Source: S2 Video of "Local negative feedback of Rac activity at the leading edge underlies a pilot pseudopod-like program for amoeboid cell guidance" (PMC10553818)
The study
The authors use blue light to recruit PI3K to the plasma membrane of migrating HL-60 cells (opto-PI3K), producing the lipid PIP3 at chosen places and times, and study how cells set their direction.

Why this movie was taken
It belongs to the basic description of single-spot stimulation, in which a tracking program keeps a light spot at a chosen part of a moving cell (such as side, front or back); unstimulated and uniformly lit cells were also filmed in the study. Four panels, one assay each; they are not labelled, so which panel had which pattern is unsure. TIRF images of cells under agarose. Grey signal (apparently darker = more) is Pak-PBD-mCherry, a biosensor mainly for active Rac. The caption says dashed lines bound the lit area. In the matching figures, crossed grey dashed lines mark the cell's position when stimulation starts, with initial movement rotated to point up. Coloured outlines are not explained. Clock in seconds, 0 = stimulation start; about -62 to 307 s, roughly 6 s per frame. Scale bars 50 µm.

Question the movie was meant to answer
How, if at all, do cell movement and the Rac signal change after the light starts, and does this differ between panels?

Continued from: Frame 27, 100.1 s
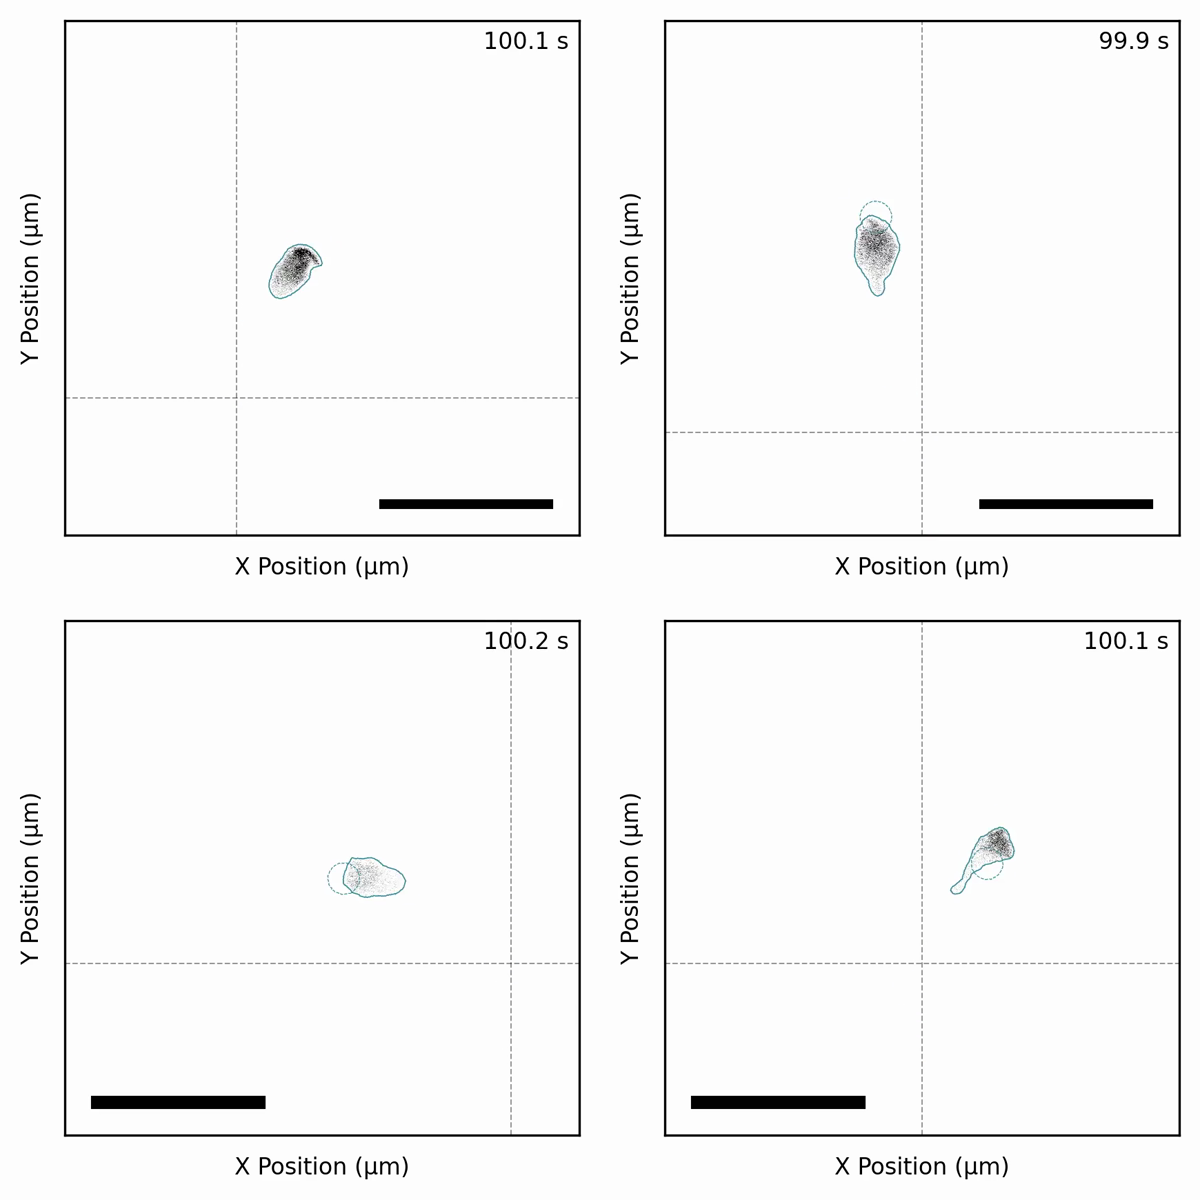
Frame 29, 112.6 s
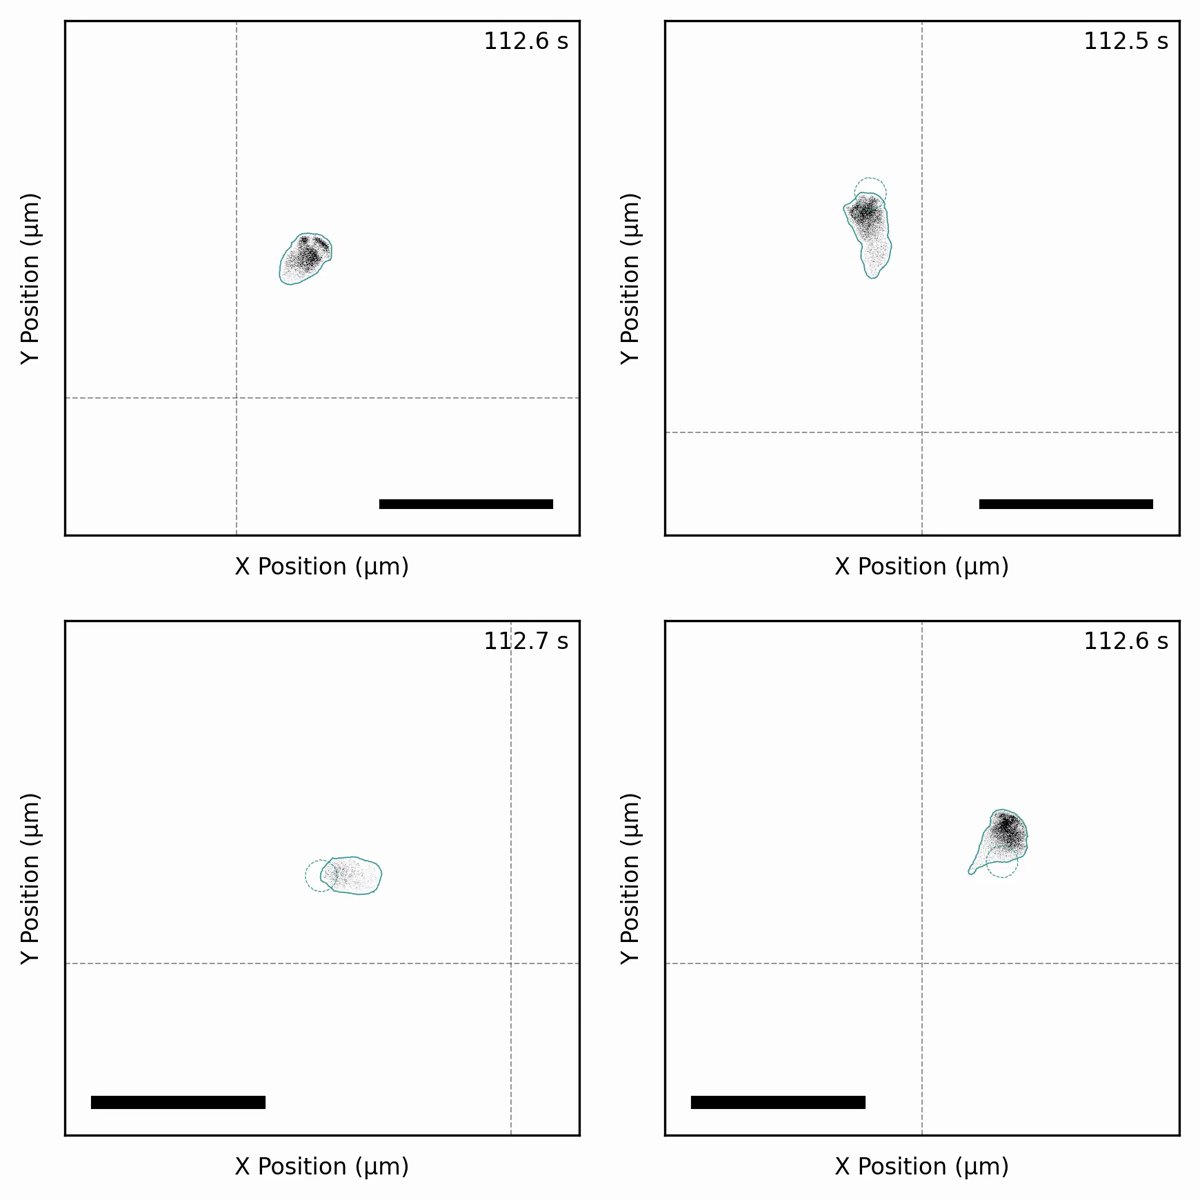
Front-directed PI3K again coincides with a renewed front in the upper-right cell, so its second loss of Rac was another dip, not lasting adaptation. Active Rac condenses from the diffuse mid-body signal into a focus beside the spot by 106 s, then fills the front as that flank juts out as a corner. The rear half becomes Rac-poor, sharpening polarity. The front gains about 7 µm and the tail 5, so Rac recovers without a clear speed-up. Recurrent feedback and inhibition under constant input could explain this, since the spotless cell cycles too.

The rear-lit cell's turned front consolidates: Rac strengthens there and the body broadens, while the tail holds until 106 s, then snaps in about 7 µm, probably as adhesion yields to myosin tension. The lit trailing edge still shows no Rac focus.

The side-lit cell keeps moving toward its spot, both ends gaining about 7 µm, with only faint Rac. The spotless cell fills its hook with Rac, then splits it into an edge band and an inner focus, perhaps through local inhibition or membrane lifting.

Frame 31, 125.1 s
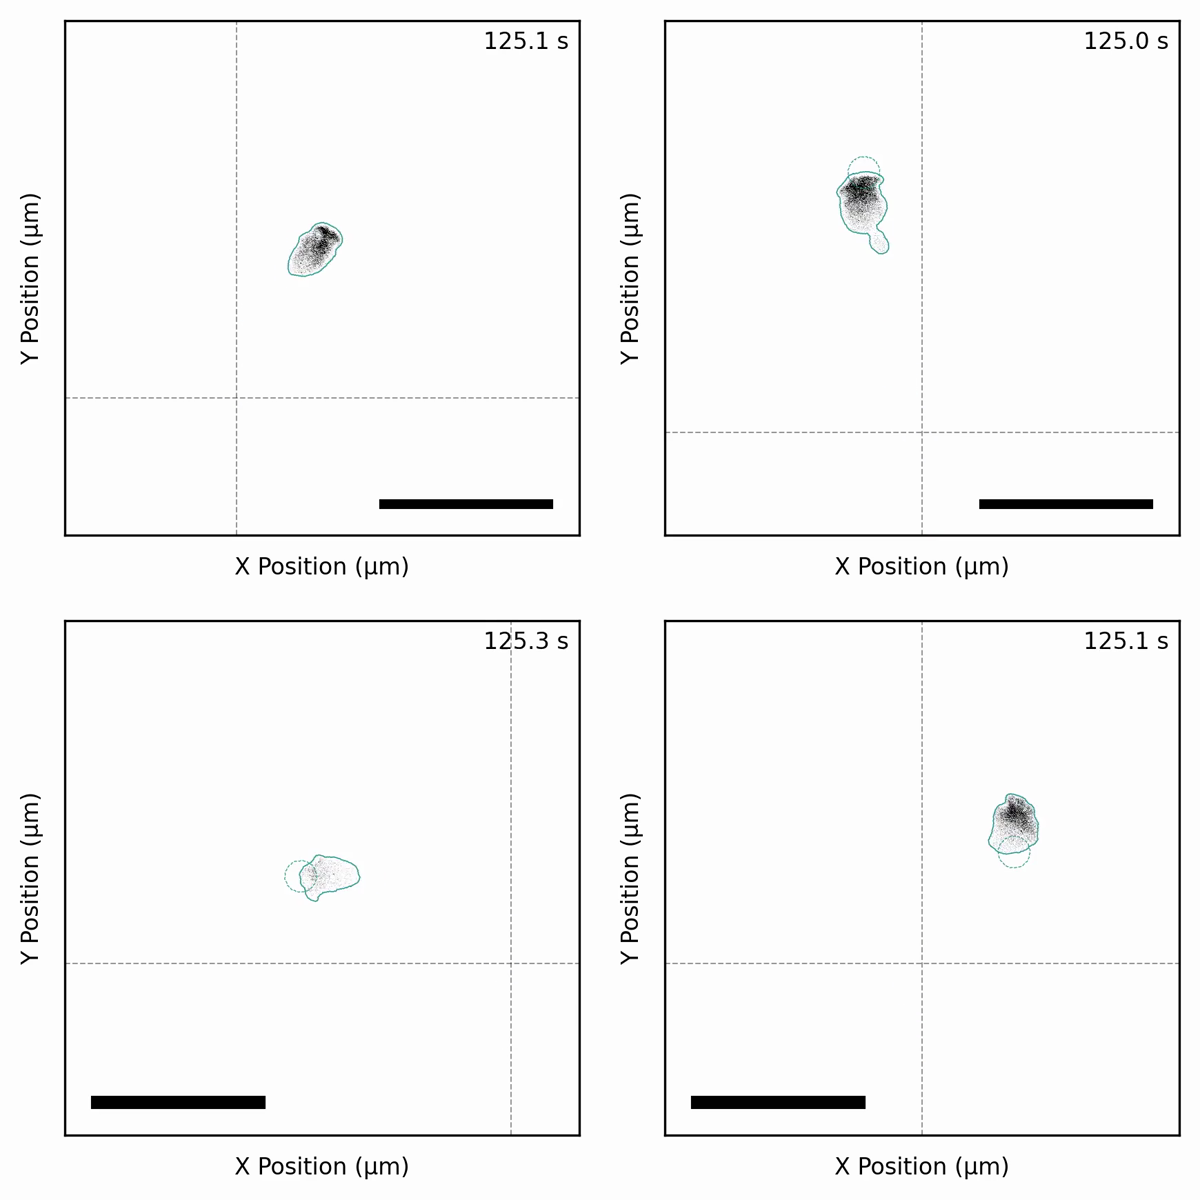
Front-directed PI3K now coincides with a broader, symmetrical front in the upper-right cell. Active Rac first condenses into a strong focus on one flank of the spot, then spreads across a flattened, two-cornered edge about 12 µm wide. The front still gains only about 6 µm and the tail 7, so Rac probably determines where the front extends more than how fast the cell travels. A neck leaves a Rac-poor stub, consistent with myosin squeezing cytoplasm forward while the tail tip lags.

The rear-lit cell withdraws its thin tail remnant by 119 s and becomes compact. The spot again sits on its rear, yet Rac stays at the opposite end, with a small frontal bud by 125 s; the front advances 4–5 µm away from the light, so polarity still resists reversal.

The side-lit cell grows a lobe partly outside its spot but continues toward the light, gaining about 6 µm at both ends. The spotless cell merges its split Rac into a front-corner focus while advancing about 4 µm, another unprompted cycle.

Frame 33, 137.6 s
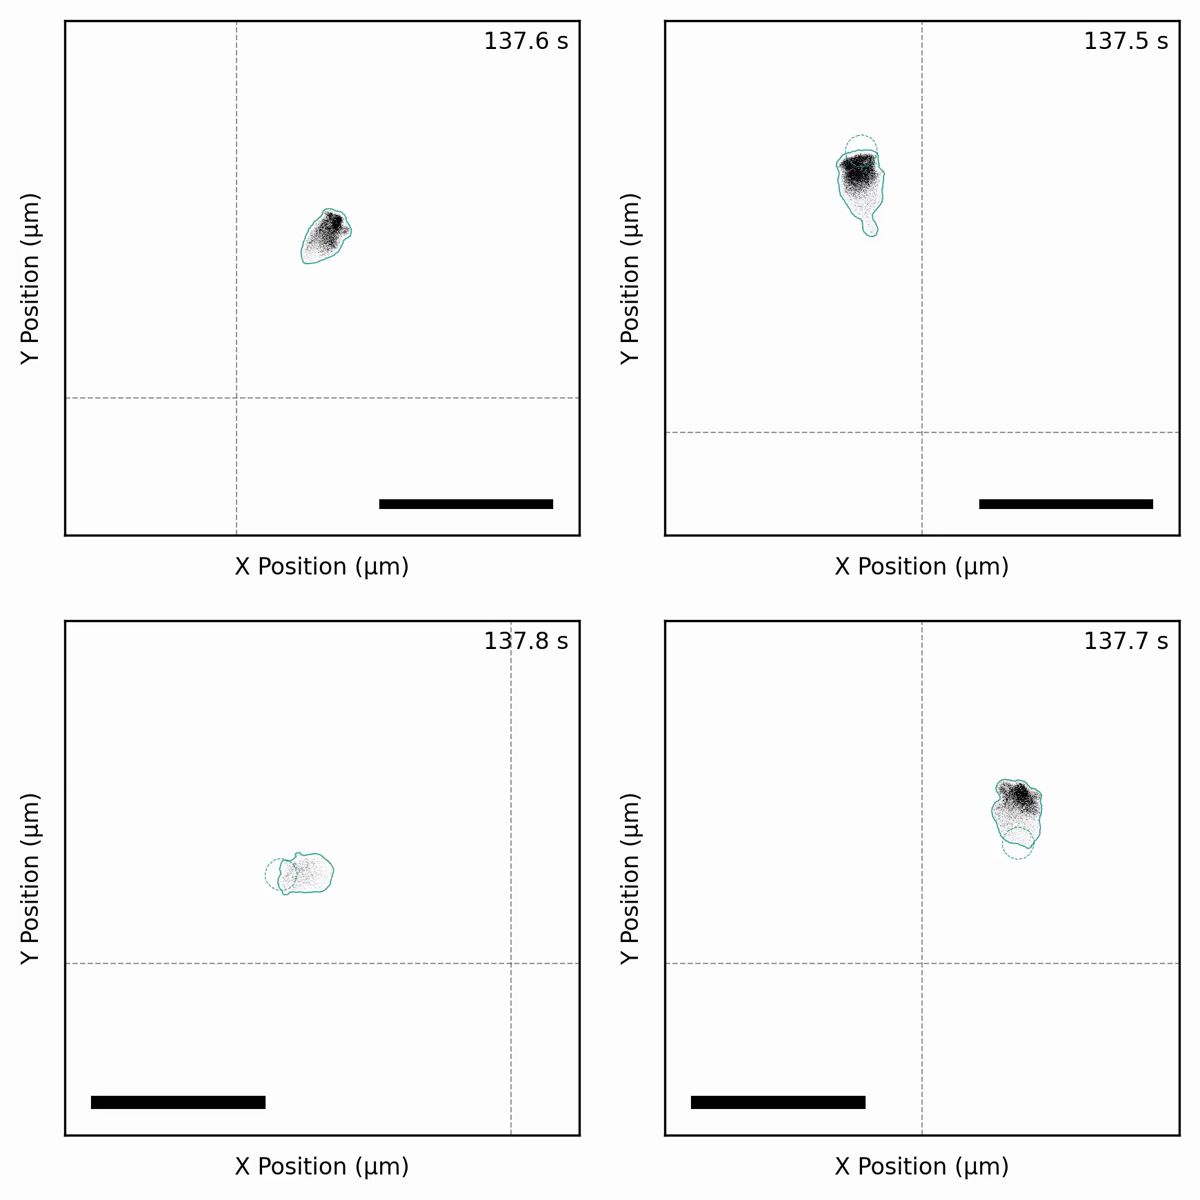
Front-directed PI3K now coincides with one of the strongest Rac fronts so far in the upper-right cell. Active Rac draws together by 131 s, then intensifies into a dense block spanning the front third, beyond the spot, while the rear stays Rac-poor. Positive feedback probably amplifies and spreads the input. The front still gains only about 6 µm and the tail 5, supporting the weak link between Rac level and speed. Its neck lingers as the body tapers toward it, so the tail is dragged along rather than snapped in.

The rear-lit cell resists reversal again and undoes its earlier turn: its heading, about 50° off course at 100 s, is back on the original line away from the light. Its frontal bud shifts to a corner and swells into a Rac-containing lobe, while a stronger focus forms beside it. Two sites now compete at the unlit front, which advances about 4 µm as the lit rear narrows.

The side-lit cell gains 6 µm at its lit front and 7–8 at the rear, shortening, with only faint Rac. The spotless cell keeps a front-corner focus and its 4 µm pace.

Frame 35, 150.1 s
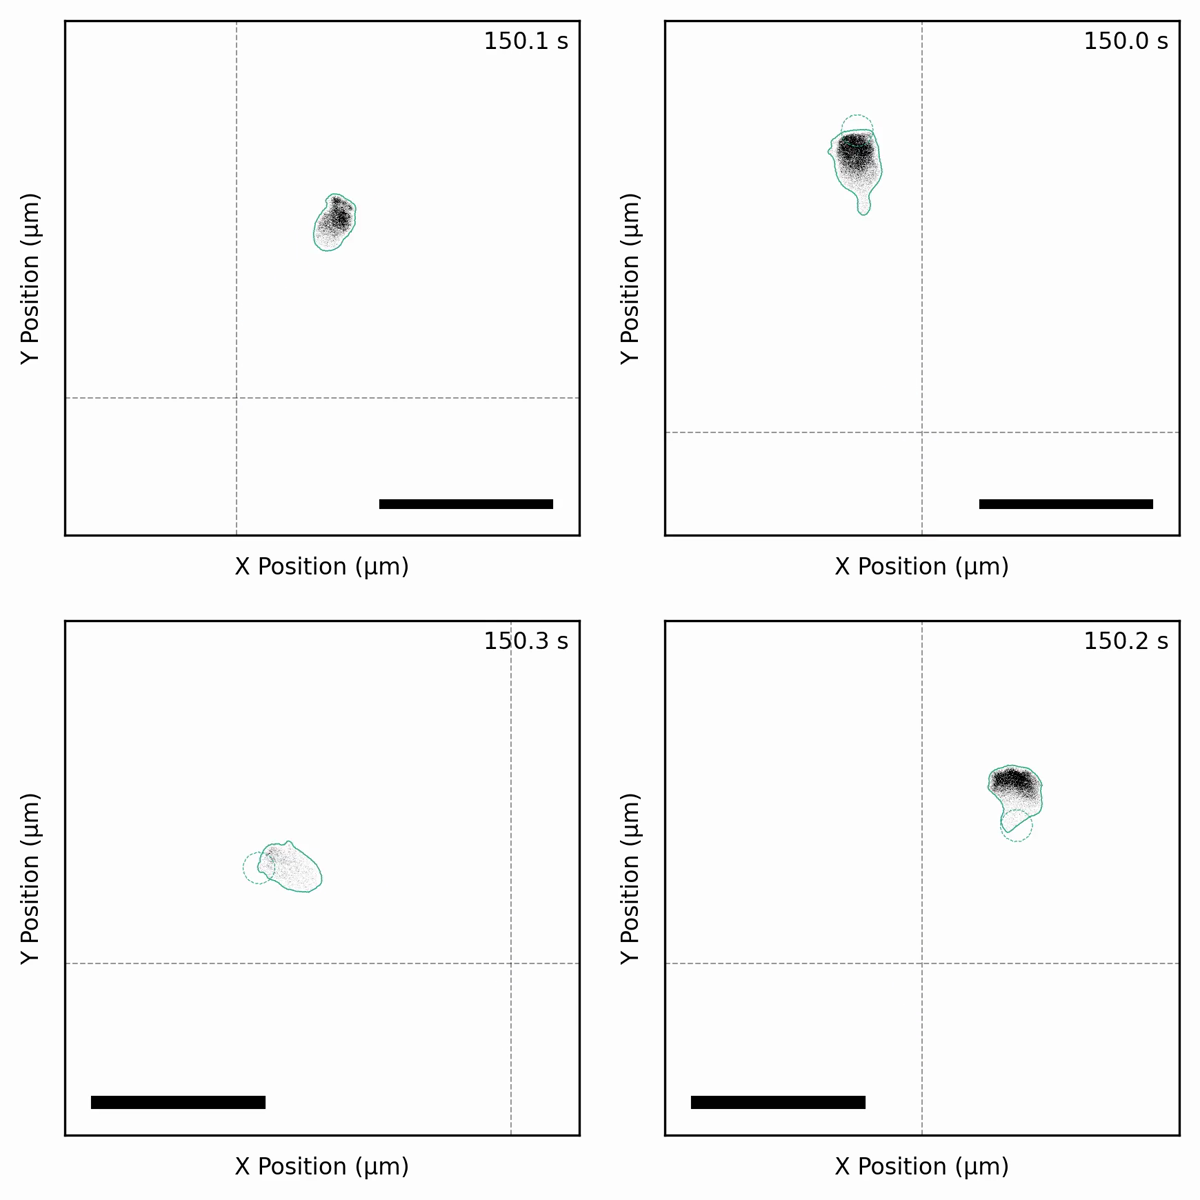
The rear-lit cell settles the contest at its unlit front by merging rather than reversing. By 144 s the corner lobe and neighbouring focus fuse into one Rac cap, which then forms a strong band across the broadened front. The lit rear narrows into a slanted, Rac-poor tail, and both ends advance 4–5 µm away from the light. Rac feedback at the front, with myosin contraction at the rear, probably overrides the local PI3K input; the Rac rise could also be spontaneous.

The front-lit cell keeps its dense Rac block, now slightly set back from the edge. Spikes appear at both front corners, but only one remains by 150 s, consistent with the lit front outcompeting side protrusions. Front and tail each gain about 6 µm, dragging the thin stub along.

The side-lit cell's front turns ragged, then rebuilds as a blunt lobe in the spot with faint Rac nearby. It gains 6 µm there but only 3–4 at the rear, so it elongates. The spotless cell's frontal Rac flattens into an edge band, then reforms mostly behind the edge, cycling without local input.

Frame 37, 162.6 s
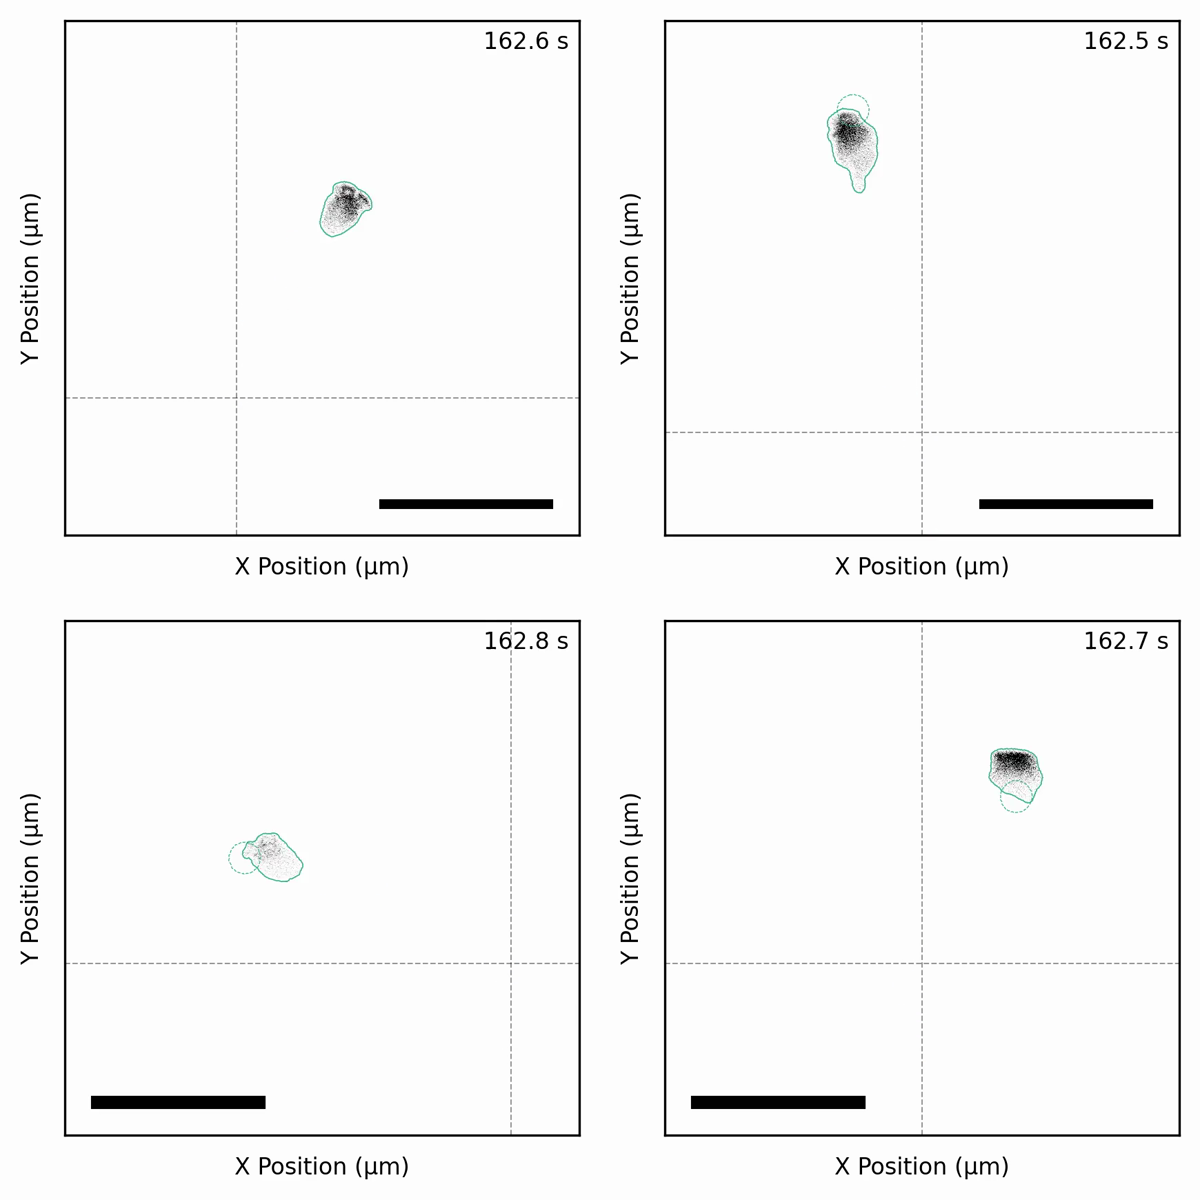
The rear-lit cell keeps defending its original front, and its contractile rear remains functional inside the light. By 156 s the front fans out to about 17 µm with Rac at its centre, while the lit rear thins to a strand. That strand then retracts, probably as myosin tension overcomes adhesion. The cell becomes compact, with a sharp Rac band along its flattened unlit edge. The front gains about 5 µm and the rear 8, so local PI3K has neither built a visible rear Rac focus nor stopped retraction.

The front-lit cell shifts Rac toward one flank, then its dense block shrinks and pales as the front narrows. Both ends still advance about 6 µm, again separating Rac level from speed.

The side-lit cell extends a lateral spike outside the spot, then loses it as a narrow lobe forms in the light, favouring the lit front; Rac stays faint. The spotless cell spreads its front sideways into a hook, with Rac split into edge patches and an inner focus, another unprompted reorganization.

